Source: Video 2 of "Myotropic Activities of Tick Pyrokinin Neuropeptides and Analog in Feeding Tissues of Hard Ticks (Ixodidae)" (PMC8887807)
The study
The authors dissect unfed adult female ticks of two species, remove the midgut, reproductive tissue, synganglion (central nervous system) and other organs, bathe the preparation in tick saline, and film feeding tissues before and after adding pyrokinin peptides or an analog.

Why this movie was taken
It shows the mouthparts of one Rhipicephalus sanguineus (brown dog tick), first labelled "saline", later "Rhisa-CAPA-PK1 (10 µM)", the tick's own pyrokinin ("same tick"). An orange arrow marks the cheliceral digits. Single view, colour camera on a stereo microscope, no fluorescent marker. In the main assay, solutions were at about 26 °C and filming lasted 1 min, starting 3 min after each treatment; whether this clip is cut or sped up is not stated. No clock or scale bar is visible in the frames seen.

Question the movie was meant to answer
Do the cheliceral digits behave differently in the peptide than in saline, and if so, how?

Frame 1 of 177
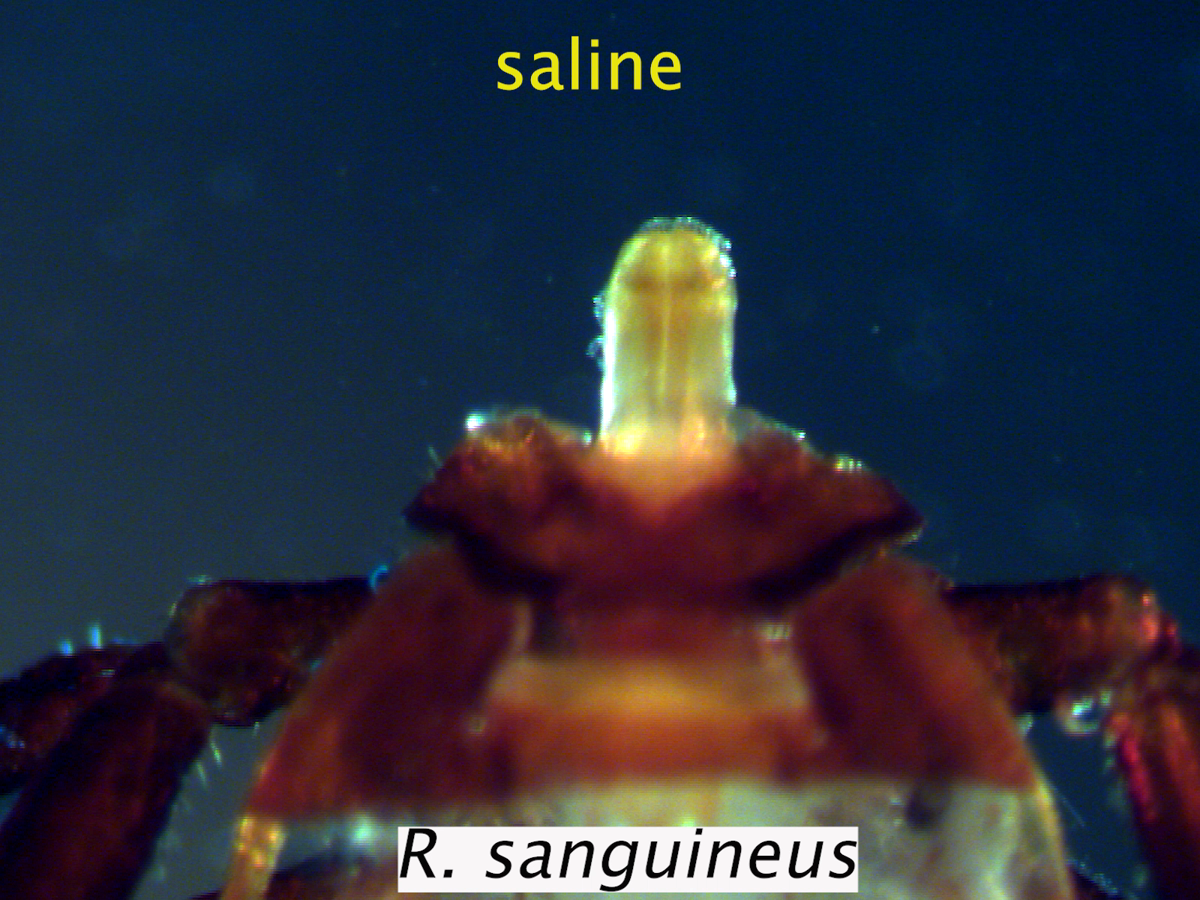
The preparation is the feeding apparatus of a brown dog tick, with most of its central control removed. The broad basis capituli, angular at the sides as is typical of *Rhipicephalus*, carries a pale central shaft made up of the paired chelicerae and the toothed hypostome that lies against them. The palps that normally flank this shaft are not evident and were probably trimmed away. Each chelicera ends in small toothed digits. In ticks generally, muscles in the cheliceral base pull on long tendons to swing the digits outward and back, cutting the host's skin so the hypostome can anchor; retractor muscles and body fluid pressure move the whole shaft.

Because the dissection removes the synganglion, any digit movement must come from muscles, or from severed motor endings and other peripheral tissue. Pyrokinins act on G protein-coupled receptors and stimulate visceral muscle in insects, so the experiment asks whether the tick's own peptide can drive this motor system peripherally.

The tick is now in saline, its baseline. The chelicerae lie side by side along a midline seam, and their tips form a compact, rounded end with no digit clearly splayed. One frame cannot show whether the muscles are silent or between contractions.

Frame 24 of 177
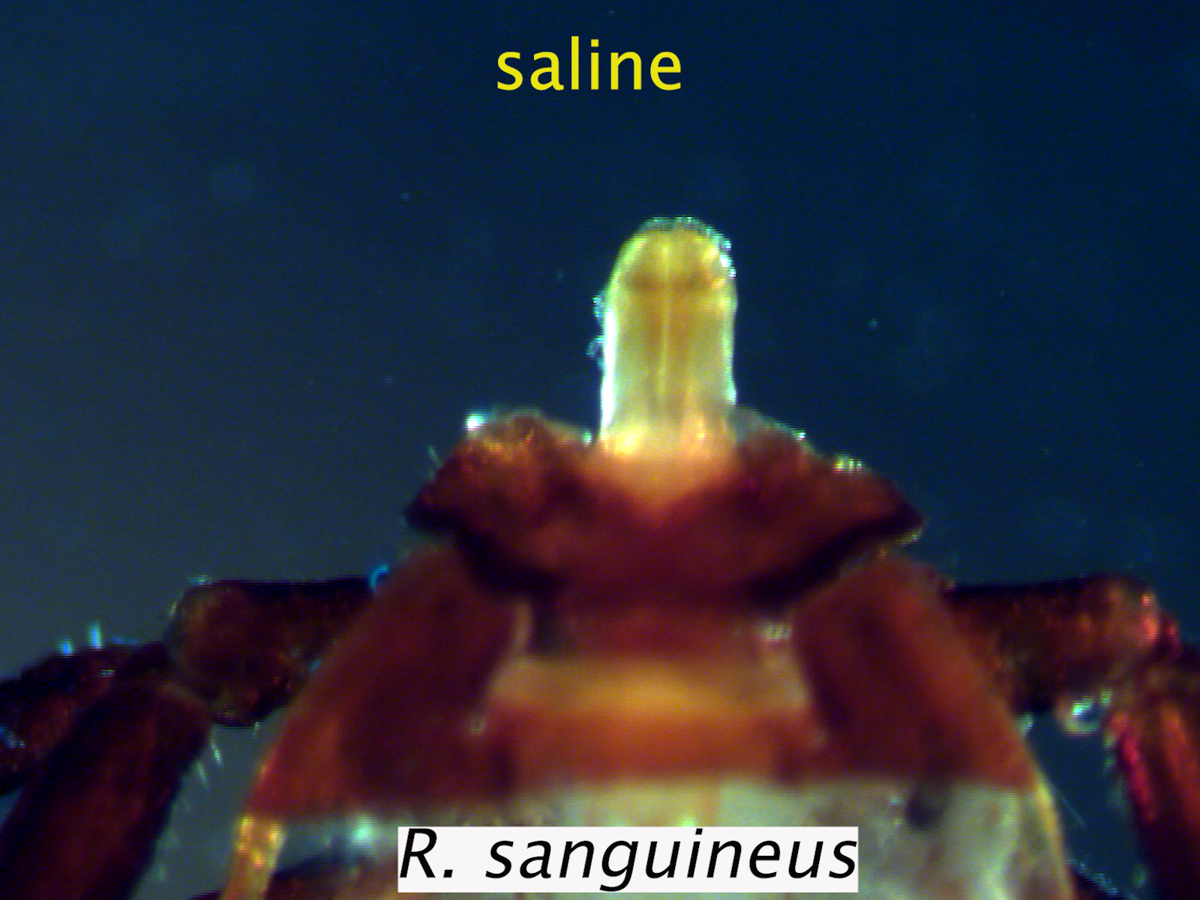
The feeding apparatus stays at rest in saline. In every sampled moment the chelicerae keep the same length beyond the basis capituli, their midline seam stays straight, and the digits remain folded into the rounded tip. The legs do not shift either; only fine particles drift in the bath, so the fluid is moving while the tick is not.

This stillness weakens the idea that the first frame caught a pause between regular contractions, although a brief twitch between samples could be missed. It suggests that, with the synganglion gone, the cheliceral muscles receive no sustained drive and generate no obvious rhythm of their own. That would fit arthropod skeletal muscle, which usually contracts only when motor neurons release transmitter, commonly glutamate.

Rest alone does not show that the muscles are still able to contract. Only a response in this same tick after peptide is added would demonstrate that.

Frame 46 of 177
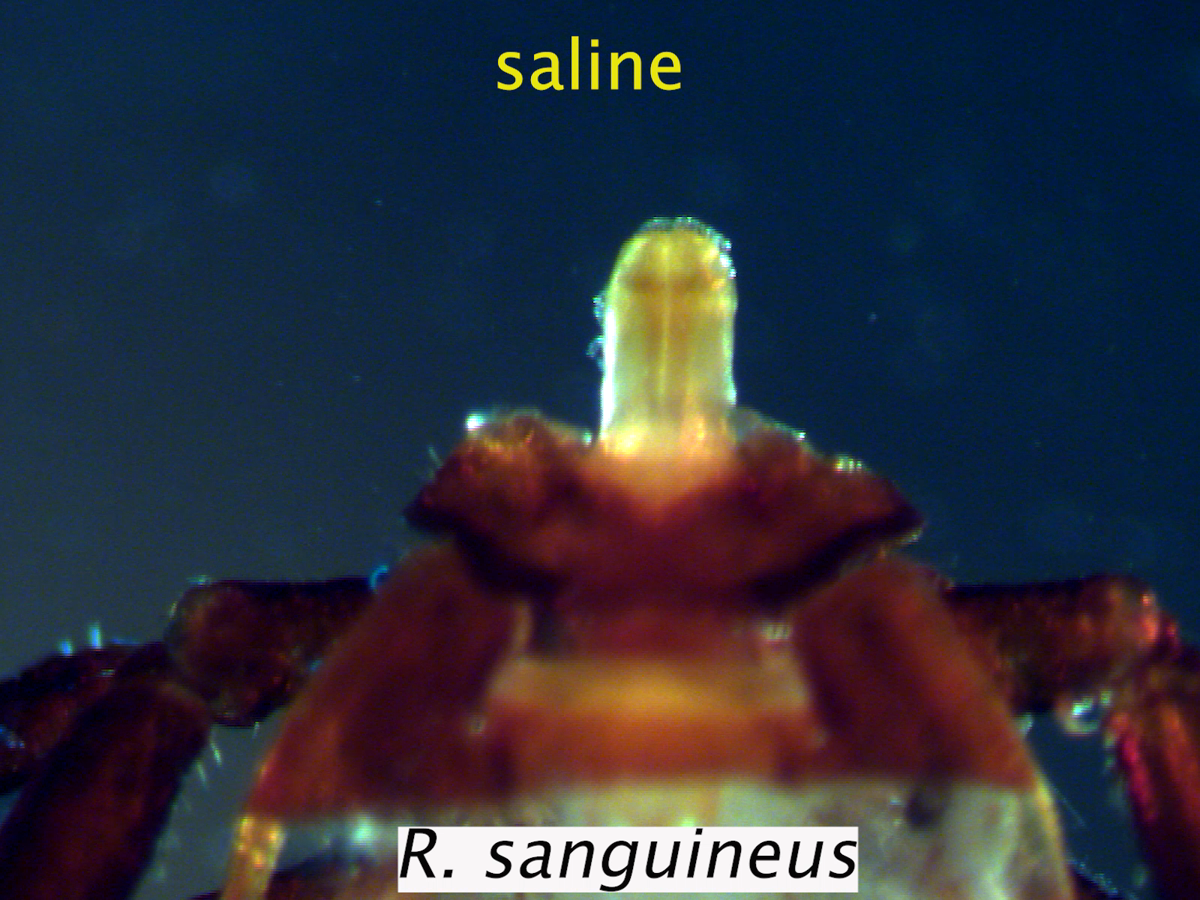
The cheliceral motor system remains at rest in saline. The digits stay folded into the rounded tip, and the shaft neither extends nor retracts from the basis capituli at any sampled moment. The longer baseline makes slow spontaneous activity less likely, such as gradual digit spreading or drifting muscle tone, though a very brief twitch could still fall between samples.

The position also holds while particles keep drifting past, so this gentle bath flow is not enough to displace the digits. Their folded posture is probably held passively by stiff cuticle and joints, or by balanced tension in the opposing muscles and tendons; the view cannot separate these. Either way, repeated digit movement later in this tick would be hard to blame on slow drift of the fluid, although adding a new solution could itself disturb the preparation.

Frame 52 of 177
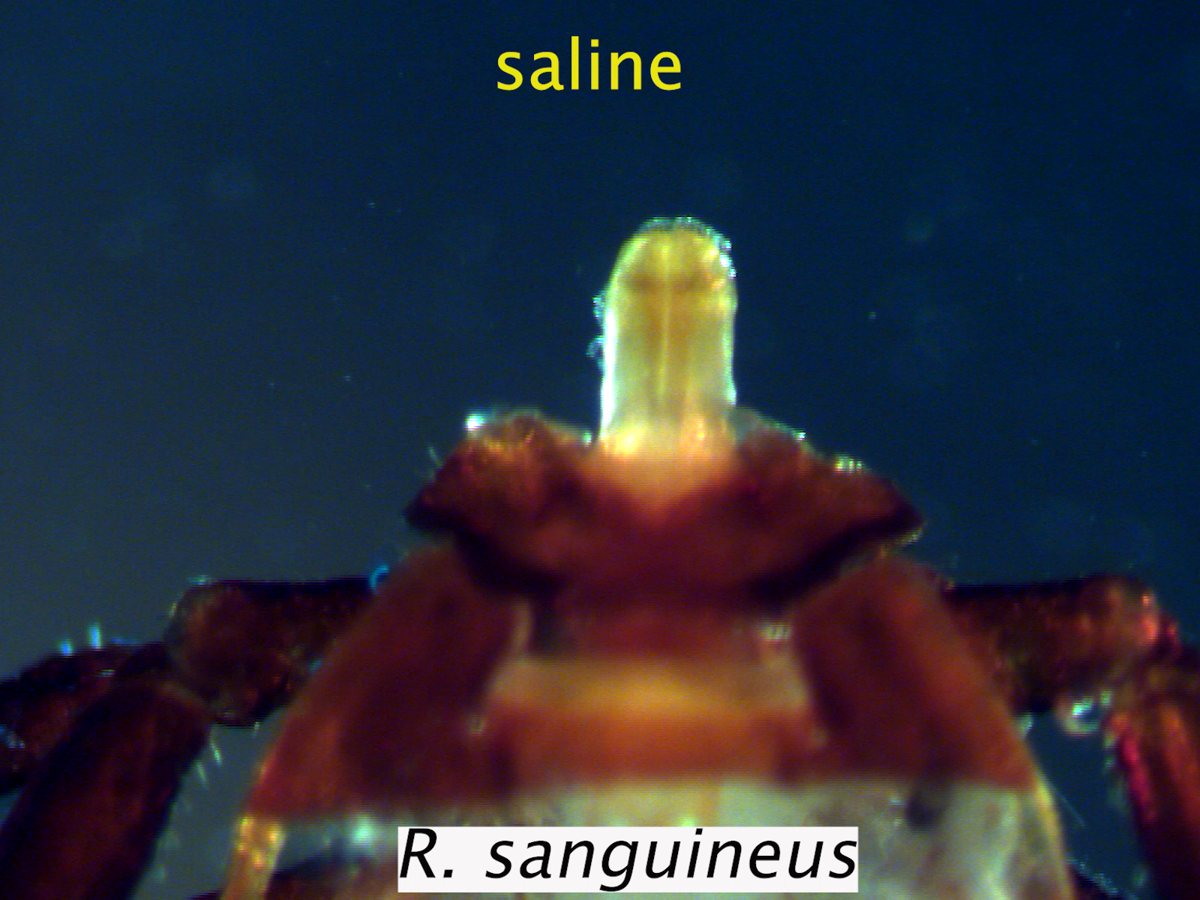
The cheliceral muscles stay quiet in saline. Across this closely sampled stretch the digits remain folded into the rounded tip, the paired shafts keep their length beyond the basis capituli, and the legs hold their posture, while the fine particles in the bath shift only slightly.

The close sampling narrows the gap left open earlier: for this short interval, a twitch would have had to come and go between neighbouring frames, or be too small to move the digits visibly. The quiet state therefore probably reflects a lack of effective excitation at the muscles rather than missed rapid contractions. It does not tell us whether the severed motor endings are silent or are releasing too little transmitter to move the digits.

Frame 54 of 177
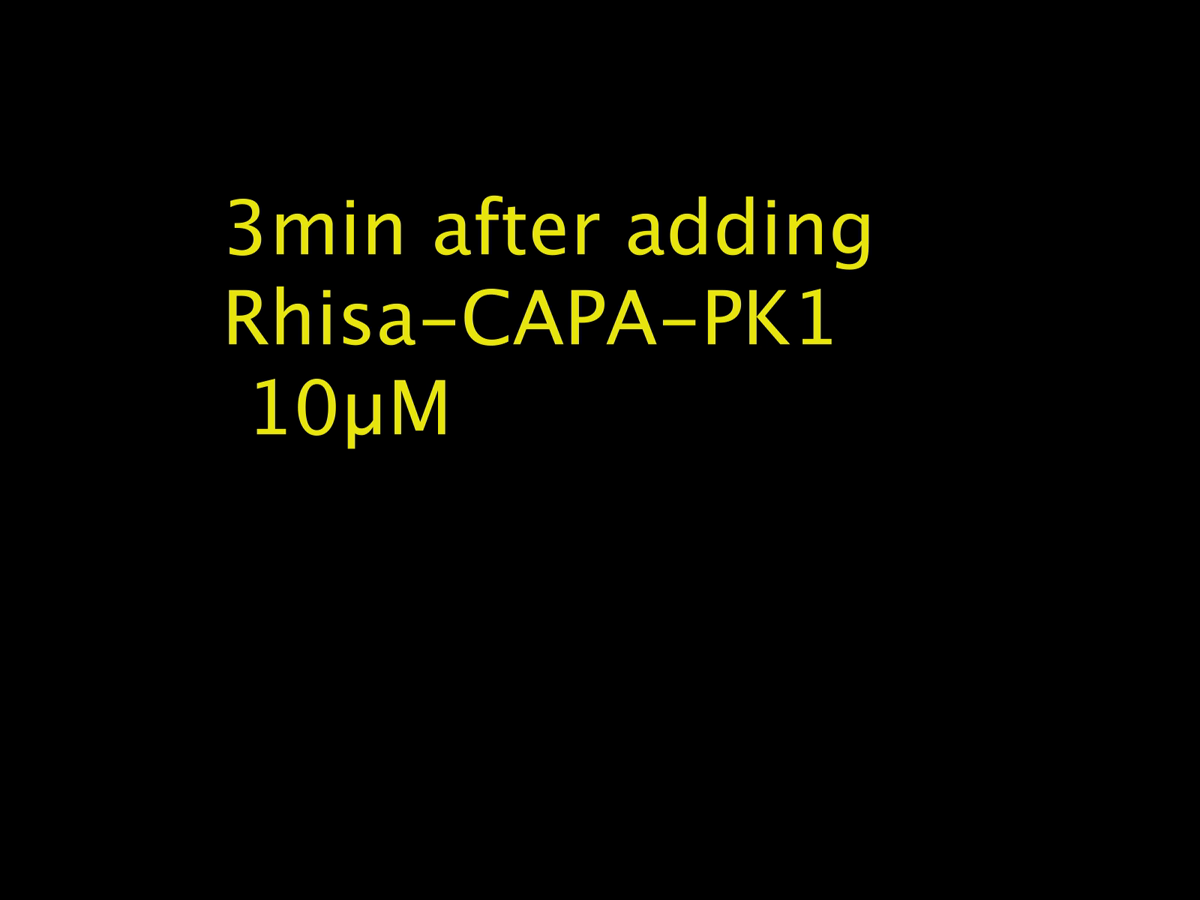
The tick's tissues have now spent three minutes in 10 µM Rhisa-CAPA-PK1, according to the title card, but the preparation itself is not shown, so any response remains unseen. The movie skips the onset: it cannot show how soon the cheliceral muscles respond, if they do, or whether adding the solution disturbed the digits at first.

Three minutes probably lets the peptide diffuse into the opened body and reach exposed muscle and severed nerve endings. Pyrokinins share an amidated FXPRL-type tail that activates their receptor, and in other work tick pyrokinin receptors expressed in cultured cells raise intracellular calcium. A similar signal here could excite muscle directly or promote transmitter release from motor endings. The dose is high, likely near receptor saturation, so it tests whether the tissue can respond rather than what circulating peptide normally does.

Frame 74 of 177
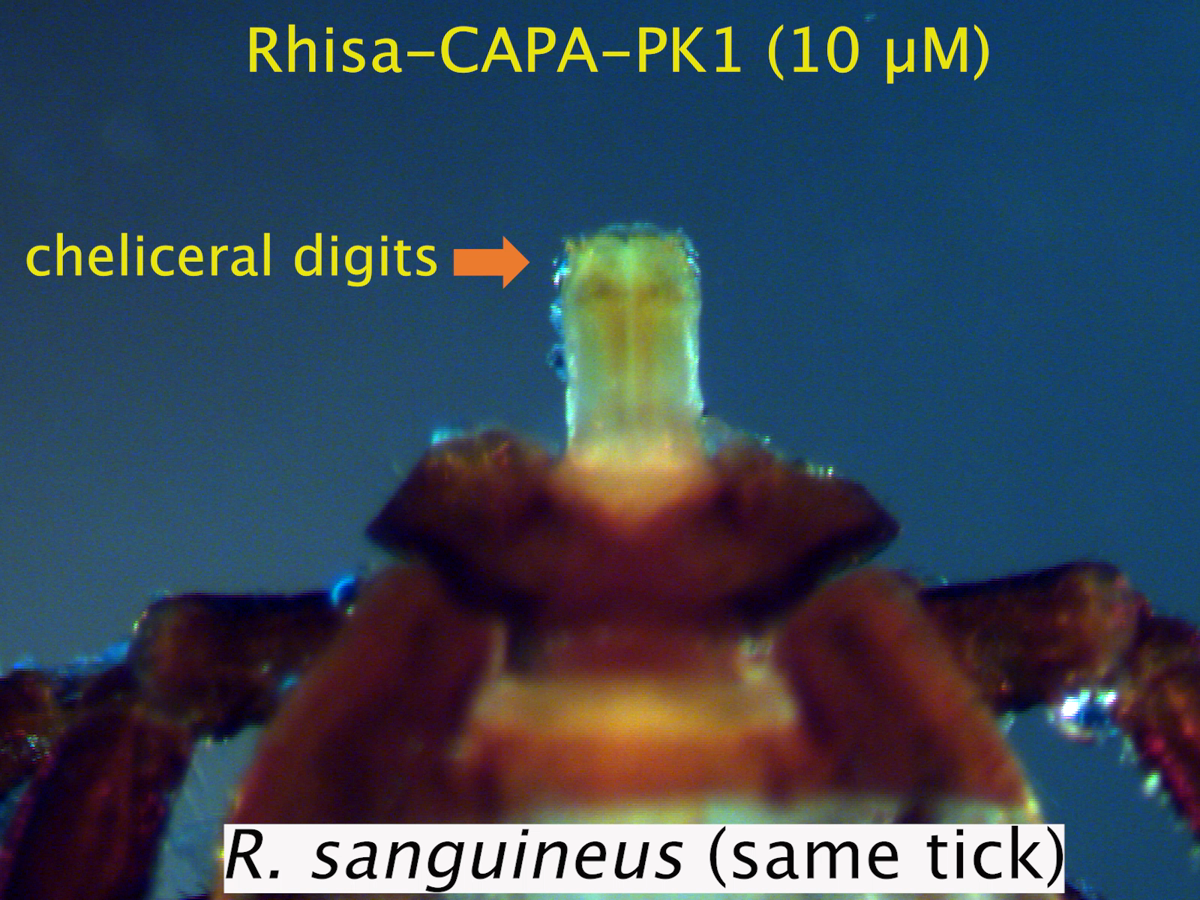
The feeding apparatus of the same tick is now in view under Rhisa-CAPA-PK1, and one digit is held differently than in saline. The end of the cheliceral shaft is blunt and nearly square, with a shallow midline notch, where the saline notes describe a compact, rounded tip. Measured from the midline seam, the change lies on the side marked by the arrow: its half of the tip, which sloped inward in saline, now reaches nearly as far out as its partner, so the end is about a tenth wider. The opposite half is little changed, and the shaft keeps its length and width.

This would fit the arrow-side digit being drawn outward by tension in its tendon, while its partner stays much as it was. The mouthparts also lie a few degrees differently in the dish, and a slight roll or refocus after the solution was added could contribute. This single view of the treated tick shows a posture, not a contraction, so it cannot yet say whether the peptide activates these muscles. Digits that change position repeatedly while the basis and legs stay still would be much stronger evidence.

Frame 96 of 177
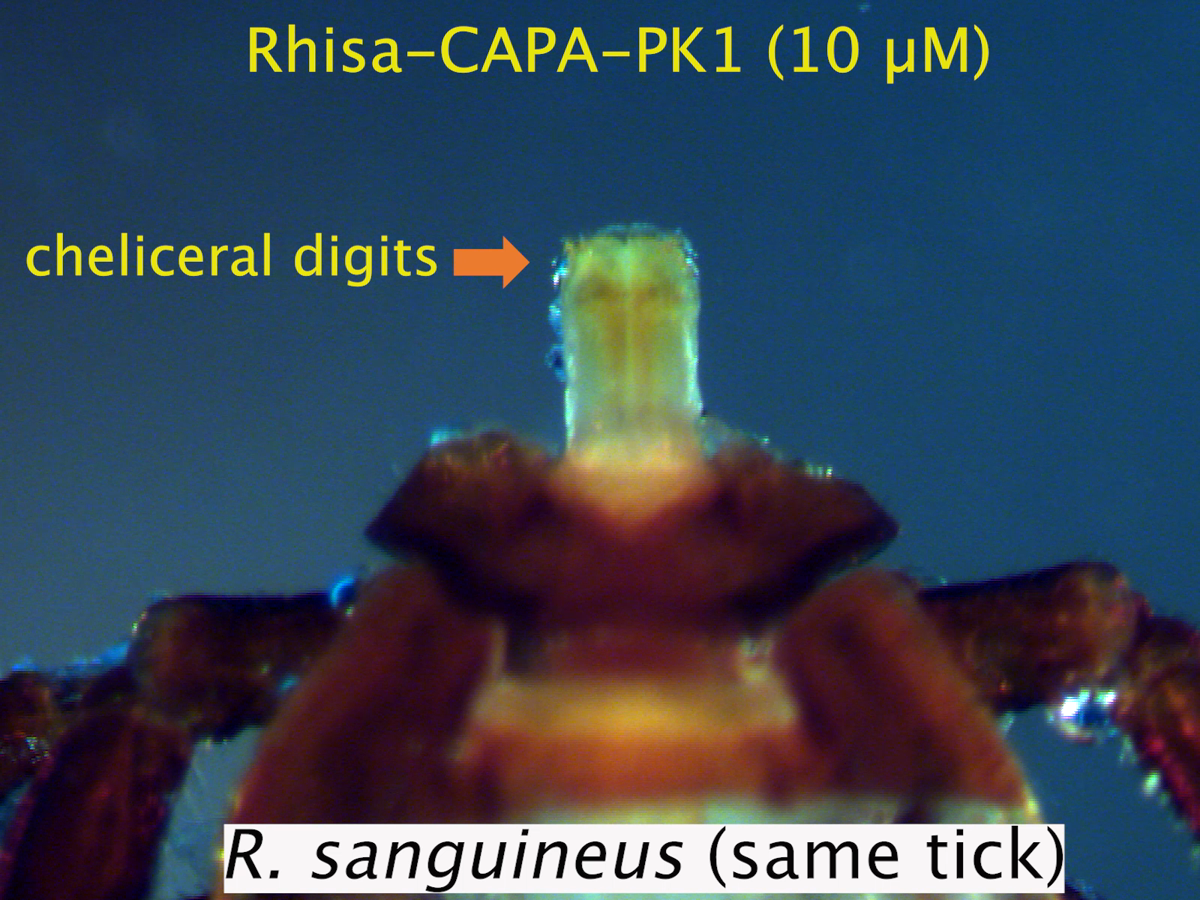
The digit muscles are now active in Rhisa-CAPA-PK1: the arrow-side digit makes small, quick swings while the rest of the mouthparts stay fixed relative to each other. It flicks outward and back about four times, near frames 82, 87, 91 and 93, each lasting one or two frames. The sweep spans only about 1% of the shaft's width, but no digit moved like this in any saline frame. Its partner makes one slighter outward move, near frame 84.

The digit shifts outward and rearward together, as expected when a tendon turns it about the hinge at its base, and the return could be elastic recoil or pull by an opposing muscle. The shaft neither extends nor retracts, so the digit muscles rather than the retractors are probably working. The whole preparation also begins to turn very slowly as one piece; that is probably settling in the bath and cannot produce a quick swing of one digit. With the synganglion removed, the drive must arise in the muscle, severed motor endings or other peripheral tissue; the view cannot tell which.

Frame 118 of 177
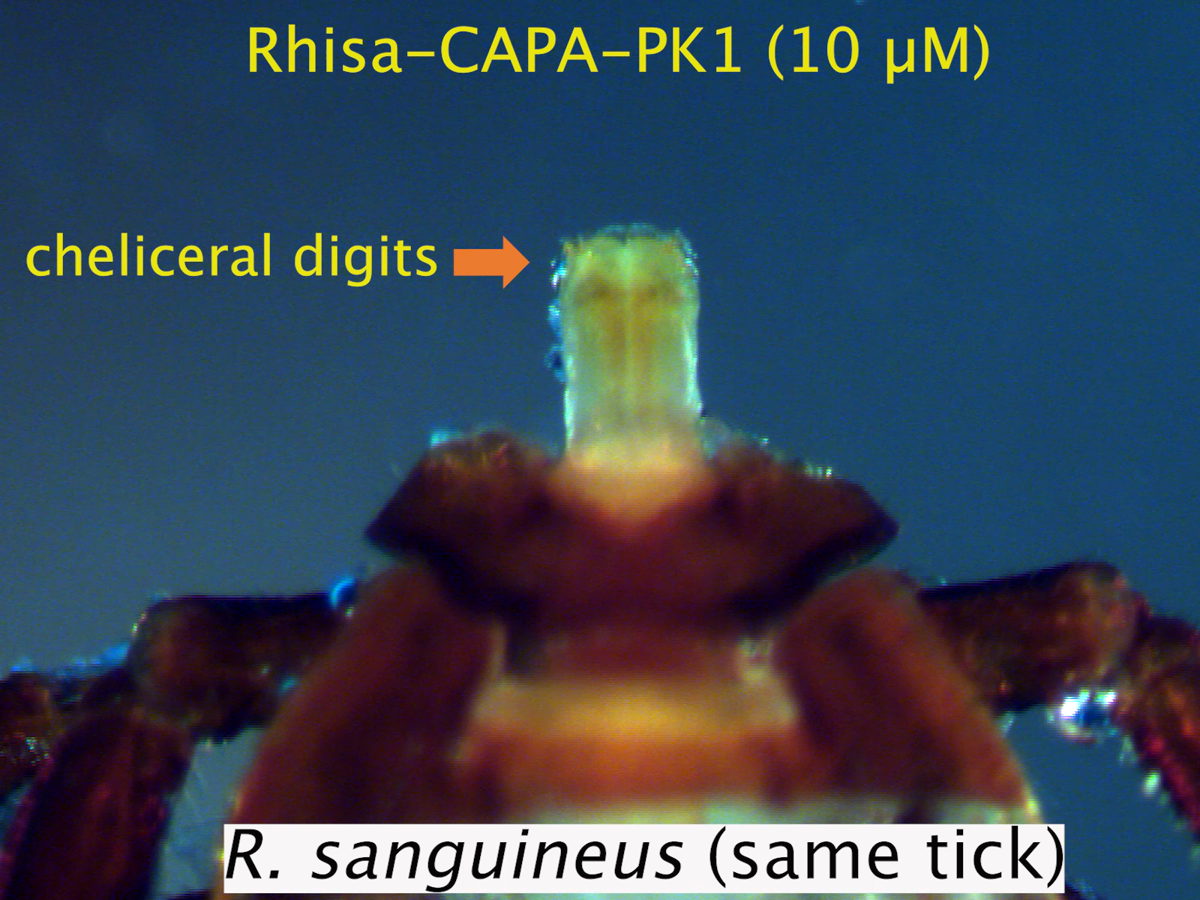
The arrow-side digit keeps twitching in Rhisa-CAPA-PK1, a little less often. It swings outward near frames 103, 114 and 118, and between swings it sits slightly inward, for instance near frames 100–102 and 105–107. The sweep is again about 1% of the shaft's width, and the shaft's edges do not share it. The partner digit only trembles, without a clear outward swing.

The uneven spacing, and the weak response of the partner, argue against a steady rhythm imposed on both chelicerae at once. Each chelicera has its own muscles in its base, so peptide or injury could excite one side more than the other. The strokes stay far smaller than a cutting sweep would need, which would fit brief activation of a few muscle fibres or muscle working against stiff cuticle without coordinated central drive.

